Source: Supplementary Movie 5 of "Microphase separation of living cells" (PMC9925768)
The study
The authors grow Dictyostelium discoideum cells (axenic strain AX2) on the bottom of a dish under a still, millimetre-scale film of nutrient medium at 22 °C, image them for days, and ask what governs how the cells are distributed in space.

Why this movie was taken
It is an atmosphere-change test, done without disturbing the cells or the liquid. Cells had been left for 2.5 days in normal air (about 21% oxygen). Right after the first image (t = 0), nitrogen was injected to lower the oxygen to 10%; it was returned to 21% at 1:40 (h:min). Single panel, transmitted brightfield, 4X objective, inverted microscope; no fluorescent marker. According to the paper, dark regions are packed, multi-layered cell aggregates, and the lighter grey background is a less dense, nearly confluent cell population. Text labels on some frames give the oxygen level. The printed clock (hh:mn) runs from 00:00 to 06:00. Scale bar 200 µm. The frame interval and the medium height are not stated for this movie.

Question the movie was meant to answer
Does changing the oxygen level of the atmosphere affect the cell aggregates, and if so how and when?

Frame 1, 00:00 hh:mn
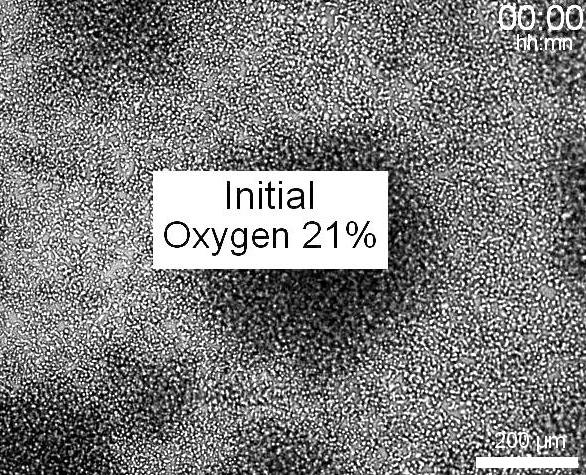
The system is a crowd of Dictyostelium amoebae, single cells about 10 µm across that crawl, divide and feed on the medium around them. They respire aerobically, and their oxygen must diffuse down from the air through a still liquid film. A dense population on the bottom can therefore draw down the oxygen around itself, most strongly where cells pile up. Because these cells are in nutrient medium, their aggregates are probably not the classic starvation mounds built by cAMP relay, though a single brightfield frame cannot exclude that.

After 2.5 days in normal air, the population is already unevenly distributed. A multilayered aggregate roughly 400 µm across sits mid-field, partly hidden by the label, with others toward the margins, where stacked cells block more light. Their edges grade into the surroundings, so the packed cells look continuous with the nearly confluent layer, where individual cells and small bare gaps can be seen.

Halving atmospheric oxygen, then restoring it, tests whether this arrangement is actively maintained according to oxygen supply. If it is, aggregates should disperse, shift or reform after a delay for diffusion and crawling; if adhesion alone holds them, they should change little. This frame is the baseline and shows no response yet.

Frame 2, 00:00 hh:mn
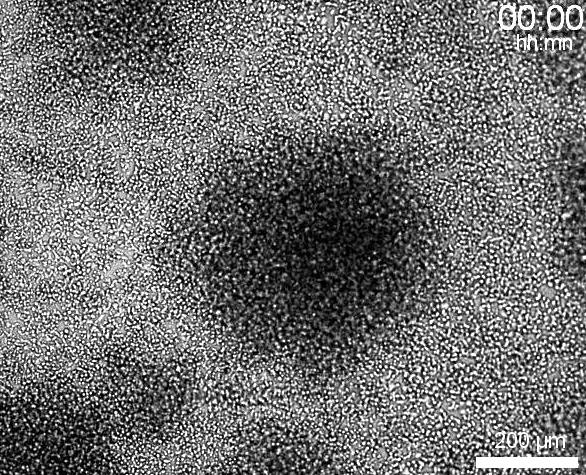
The cells have not rearranged: the clock still reads 00:00, and only the label covering the central aggregate has gone, so this is still the 21% oxygen baseline. The aggregate is now visible as one continuous mound, darkest in a core set somewhat to one side and thinning outward into the nearly confluent layer. Including that graded margin it spans about 500 µm, rather more than the 400 µm I gave earlier.

The lack of a sharp rim suggests a gradual change in the number of stacked cells rather than a tightly bounded, cohesive mass, though brightness alone cannot measure thickness. Cells in the thick core probably share the least oxygen per cell, since more of them draw on the supply diffusing down from above. If oxygen sets how many cells can stay piled up, the core and the graded margin are where a response to 10% should show.

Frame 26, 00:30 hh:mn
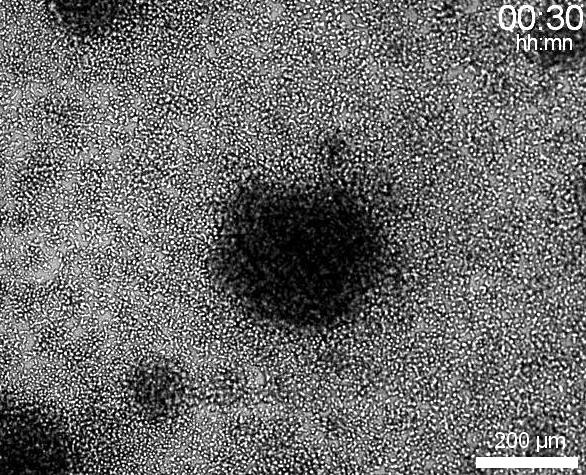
The aggregates respond to the oxygen drop within minutes by contracting, not by dissolving. The body of the central mound barely changes for about six minutes, although its faintest margin starts to withdraw slightly earlier; it then pulls in until about 00:20 and stays nearly steady to 00:30. At one fixed density level its width falls from about 440 to 375 µm, and its graded margin from about 490 to 400 µm, so the body becomes darker and the edge steeper. Neighbouring aggregates also become smaller and better defined, and a small cluster is left just outside the central mound.

The short lag fits oxygen diffusing through a millimetre-scale film; oxygen at the bottom probably goes on falling for longer, since about 1 h 30 was quoted for a 2.7 mm liquid layer (PMC8378850). The margin retreats at roughly 3-5 µm per minute, locally up to about 8, close to the 5 µm per minute reported for crawling AX2 cells (PMC10307954) and too fast for growth or division to explain. The mound's summed darkness does not fall while it shrinks, so most cells probably pile higher instead of leaving, though darkness is not a strict cell count.

Why they move inward is a guess: cells may climb toward the better-oxygenated liquid above, or cohesion may outweigh their grip on the dish. My earlier emphasis on dispersal missed contraction, and adhesion may itself respond to oxygen.

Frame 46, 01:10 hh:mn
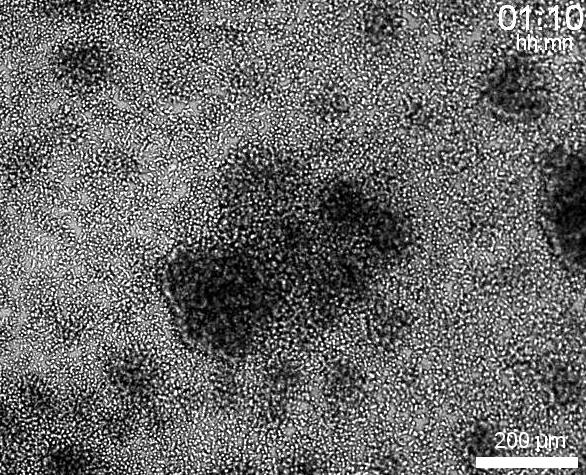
The large aggregates break up and become mobile while oxygen is still at 10%. The central mound stays whole until about 00:36, thins along one flank by 00:44, and then divides. By 01:10 two denser lobes lie roughly 300 µm apart, still joined by a thinner bridge. The larger lobe, about 200 µm across, leads with a sharp front at about 3-4 µm per minute, a pace that crawling can explain. The big corner aggregate also moves: its dense core leaves the field by about 00:50 and its thinner residue resolves into small clusters, while another large aggregate enters from the opposite margin after about 00:54. Across the layer, distinct dense patches roughly double in number, many of them 50-100 µm wide.

So contraction was only the first phase, and the steady size at 00:30 was a pause rather than a new equilibrium. Probably less oxygen supports smaller piles: each depletes its surroundings, and cells crawl toward better-supplied liquid, pulling the lobes apart. That would be aerotaxis, which Dictyostelium shows only below about 2% oxygen (PMC8378850), so cells on the bottom would have to be far below the 10% in the air. Oxygen is not imaged here, and weakened cohesion could also allow splitting.

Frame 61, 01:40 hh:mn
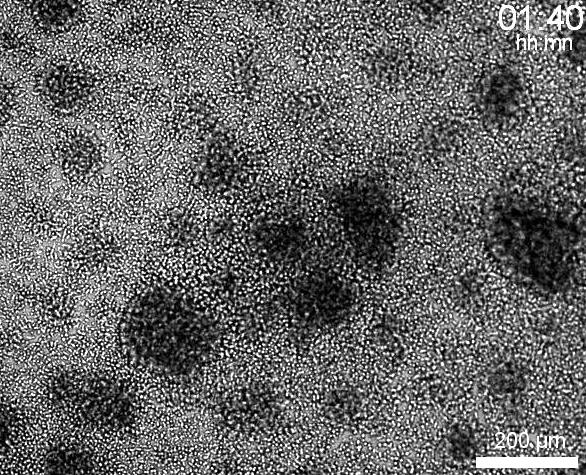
Still at 10% oxygen, the central mound finishes breaking into smaller aggregates. The upper lobe pinches off by about 01:20, the bridge to the large lobe thins close to the density of the surrounding layer by 01:24, and the remainder then resolves into three dense piles that still stand on a shared, thinner floor of cells. The five pieces are roughly 80-180 µm across, so the two lobes I described were an intermediate stage.

The large lobe loses its notch, rounds up by about 01:30 and keeps travelling outward at 3-4 µm per minute. The upper piece also moves away at about 3 µm per minute, but it shrinks and grows fainter after 01:20, so cells probably drain from it into the layer. Cells that round up and travel as a group must still cohere, which weakens my suggestion that loss of cohesion alone caused the splitting. Probably each pile escapes oxygen-poor liquid shared with its neighbours. However, the big marginal aggregate moves toward the central group at a similar pace, so mutual avoidance is not the whole story.

Small clusters now dot the layer more widely. Pieces are still moving as oxygen is restored, so 10% has not yet given a settled pattern.

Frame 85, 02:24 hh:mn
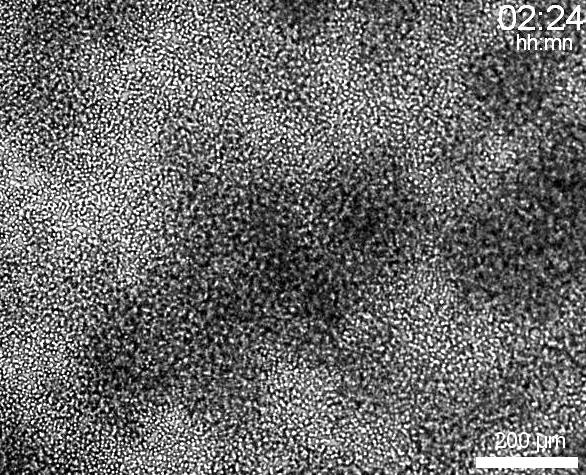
The cells reverse their compaction when oxygen returns: the piles loosen, spread and merge instead of staying as separate tight aggregates. They are still compact at 01:44, but between 01:48 and 01:52 their edges blur and the three central piles begin to join. By 02:00 these piles, the large outlying lobe and a smaller cluster beside it form a broad, lighter band roughly 800 µm long, while most small clusters fade into the layer, bringing the number of dense patches back near its starting value. The marginal aggregate loosens too, its core lightening as its edge spreads about 80 µm toward the band. Change is then slow to 02:24; a slight refocus in the last frame exaggerates its smoothness.

The lag of several minutes resembles that after the oxygen drop, as expected if oxygen must diffuse through the film. Spreading this fast requires cell movement, not growth, and the reversal argues against irreversible damage or fixed adhesion. Probably, more oxygen reaches the bottom, weakening the gradients that confined cells to small piles, though oxygen-dependent adhesion remains possible. The cells recover a diffuse state but not their original layout: the new band follows where the fragments had travelled.

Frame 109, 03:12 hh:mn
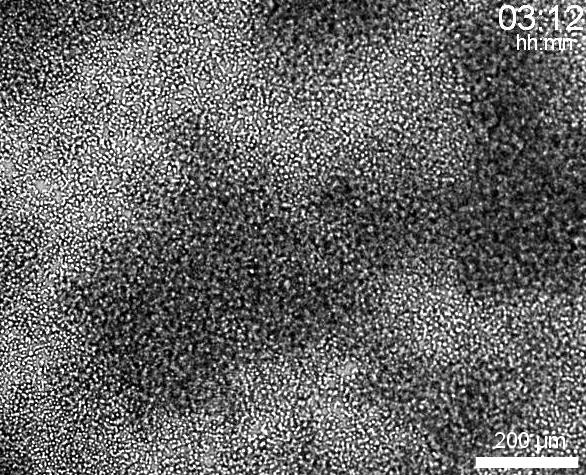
At restored 21% oxygen, the cells go beyond loosening and rebuild larger, connected aggregates. From about 02:32 to 02:56 they fill the lighter gap between the central band and the neighbouring marginal aggregate, joining the two. Over the same period that aggregate fuses with the smaller patch beside it. The small dense cores left in the central band even out while its outlying lobe broadens, so the joined region now spans about 1 mm and runs past the field edge.

Cells closed gaps of 60-100 µm in tens of minutes, which crawling can explain. Division probably adds only several percent in 48 minutes, given a doubling time near 8 h (PMC8378850). Both the central and marginal aggregates grow darker by 03:12 while the thinnest parts of the layer do not, and the marginal one's lower border steepens. This suggests that cells are sorting into the aggregates and stacking deeper, not simply spreading out.

So the diffuse state at 02:24 was transitional. Probably, more oxygen lets larger groups share the supply, although cohesion among randomly crawling cells could also drive merging.

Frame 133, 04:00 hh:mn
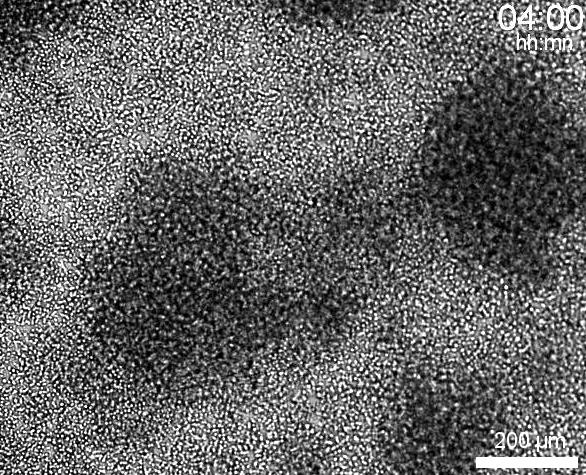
The cells start to resolve the roughly 1 mm connected region into more compact aggregates, though its two main parts are not yet separate. The marginal aggregate fills its concave flank between about 03:36 and 03:48, advances roughly 80-120 µm toward the center, and becomes a dark oval about 300 by 450 µm. The central one stays more diffuse and keeps a side extension, while a third, about 200 µm wide, condenses nearby. The bridge between the first two narrows somewhat and lightens only a little, so at 04:00 it is still a band of intermediate density, clearly denser than the surrounding layer.

Smoothing of a concave edge suggests cohesion acting like surface tension as cells crawl and rearrange. The bridge now lags behind the bodies it links: they gain cells and darken while it does not. Cohesion could produce this if cells leave the bridge for larger masses at either end; probably oxygen depletion also limits how large each pile can be. The larger aggregates now exceed the pieces at 10% and approach baseline size, in a different layout. This suggests that oxygen sets aggregate size more than position, although these aggregates are still changing.

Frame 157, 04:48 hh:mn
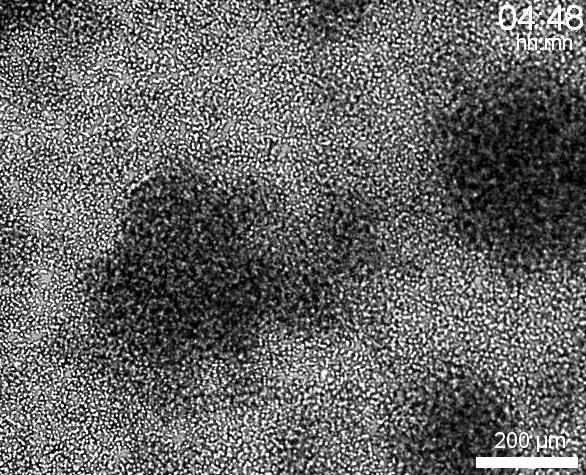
The two large aggregates now come apart, each becoming denser and rounder. The marginal one pulls in its lower flank from about 04:16 and changes from an oval to a nearly circular mound close to 400 µm across, though the field edge cuts it off. Its inner edge withdraws roughly 30-40 µm from the central group, and the bridge drains until only a faint trace, still slightly denser than ordinary thin layer, links them at 04:48. The central aggregate gathers into a darker body about 400 µm wide as its lower fringe thins, but keeps its fainter side extension. A weaker patch at the upper margin lightens.

The joining I described at 03:12 was therefore transient. Edges move only about 1 µm per minute, slower than the fragments at 10% oxygen, so the system is probably nearing balance for 21%. Cohesion can explain the rounding. The draining bridge fits cells leaving oxygen-poor liquid between neighbours, but cohesive masses drawing in their own cells would look similar. Darkening probably means deeper stacking, fed from nearby fringes rather than by division.

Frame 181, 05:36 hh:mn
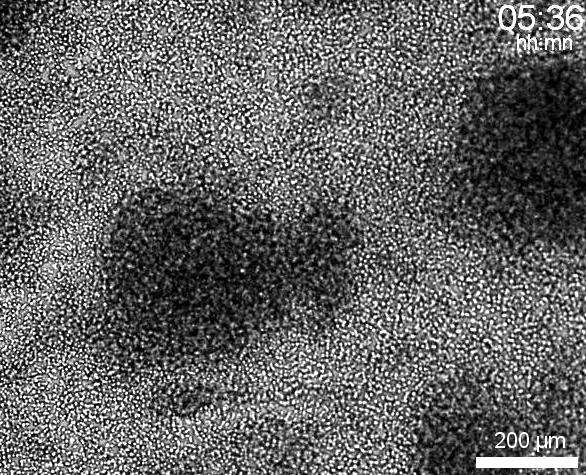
The cells are still remodelling at 21% oxygen, but slowly and at an almost constant aggregate size. In the central group, the faint side extension gathers into its own lobe, joined to the main mound by only a thin neck around 05:04-05:12. The neck then refills, so that by 05:36 the lobe, about 140 by 250 µm, is denser and broadly continuous with the mound. The last trace of the bridge to the large marginal aggregate fades after about 05:00. That aggregate draws its facing edge back about 20-35 µm, mostly after 05:12, while the lobe's outer edge pulls in by a similar amount, so the thin layer between them widens from roughly 110-140 to 170-180 µm.

Edges still move at only about 1 µm per minute, which supports slow approach to balance, though the near-split shows it is not yet static. Cells in contact apparently cohere and merge, while groups already separated stay apart, possibly because each depletes oxygen around itself. Because both sides withdraw as each rounds up, cohesion within each group could also widen the gap. Small clusters about 100 µm wide below and above the central group suggest that cells in the thin layer can still condense locally.

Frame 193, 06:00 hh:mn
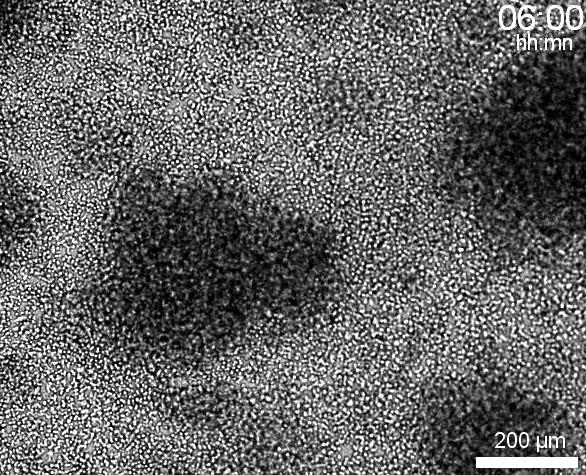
The aggregates keep gathering their own outlying cells at 21% oxygen, without returning to their original layout. The central group's side lobe draws in by roughly 30-40 µm and merges more broadly with the mound, now about 450 µm across; this alone widens the gap to the marginal aggregate to a little over 200 µm. Near the lower margin, a dense patch and its diffuse neighbour join by about 05:48, then condense into one rounder mound about 260 µm wide, probably through crawling and cohesion. Small clusters remain unsettled: one beside the central mound becomes clearly more distinct, while the one below persists with little change.

The large marginal aggregate stops retreating, so its earlier withdrawal may have been a slow fluctuation rather than steady avoidance of its neighbour.

Over six hours, cells responded to both oxygen changes within minutes, fragmenting at 10% and rebuilding larger aggregates at 21%. This supports oxygen supply as a reversible control on aggregate size. Whether it acts through aerotaxis, adhesion or both remains open, because neither oxygen nor individual cell tracks were measured here.

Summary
Dictyostelium amoebae form multilayered aggregates continuous with a thin layer of cells. They respire oxygen diffusing down through still medium, so crowded cells probably deplete their own supply, and aggregate size appears to follow the balance between that supply, crawling and cohesion.

At 21% oxygen (00:00) the central aggregate was about 500 µm wide with graded edges. After the drop to 10% its body barely changed for about six minutes, then contracted until about 00:20; at one fixed density level it went from about 440 to 375 µm. It then divided, with lobes at 01:10 and five pieces of roughly 80-180 µm by 01:40, while small clusters condensed: distinct dense patches in the field rose from about 12 to nearly 40.

After oxygen returned, the pieces blurred and merged from 01:48-01:52 and were diffuse at 02:24, with about 12 patches again. By 03:12 they had joined a neighbour in a region about 1 mm across. Its two parts compacted first and came apart slowly, mostly between 04:00 and 05:00. By 06:00 the central one was about 450 µm wide, near its starting size but in a new layout.

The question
Yes: atmospheric oxygen affects the aggregates. Lowering it to 10% makes them contract within about 20 minutes and fragment over the next hour (00:30, 01:10, 01:40). Restoring 21% loosens and merges the pieces within about 20 minutes (01:48-02:00), and large separate aggregates re-form over hours (04:00-06:00).

The movie answers whether and when clearly, because responses follow both changes, in opposite directions. It shows one field and one cycle, with no constant-oxygen control of its own. The paper's movie of undisturbed steady-state aggregates helps: there, aggregate number stays within about 6% over any 100 minutes, with no comparable burst of fragmentation. The movie answers how only partly: cells rearrange too fast for growth, but aerotaxis and oxygen-dependent adhesion remain unresolved, and the final layout was still changing slowly.

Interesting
1. At 10% oxygen, a lobe with one sharp front advances at 3-4 µm per minute (01:10) and keeps moving after rounding up. Its cells may migrate collectively up an oxygen gradient they create. But undisturbed aggregates in the paper's steady-state movie also move, typically near 2 and often up to 3.5 µm per minute, and known aerotactic rings advance at only about 1.2 µm per minute (PMC8378850). So the movement is clear, but its link to low oxygen is only plausible. Test: map oxygen with a sensor film while tracking sparsely labelled cells.

2. Contraction precedes fragmentation. Cells may first climb or cohere more strongly, then redistribute as oxygen at the bottom keeps falling. I am confident of the order, not the mechanism. Test: confocal height measurements, with adhesion mutants and varied medium depth; a diffusion-limited lag should grow roughly with depth squared.

3. Recovery passes through a diffuse, over-connected state (02:24-03:12) before separate aggregates return elsewhere. Oxygen may set aggregate size, while position depends on history. I am moderately sure, since aggregates also drift when undisturbed. Test: repeated oxygen cycles alongside constant-oxygen controls, over larger fields.

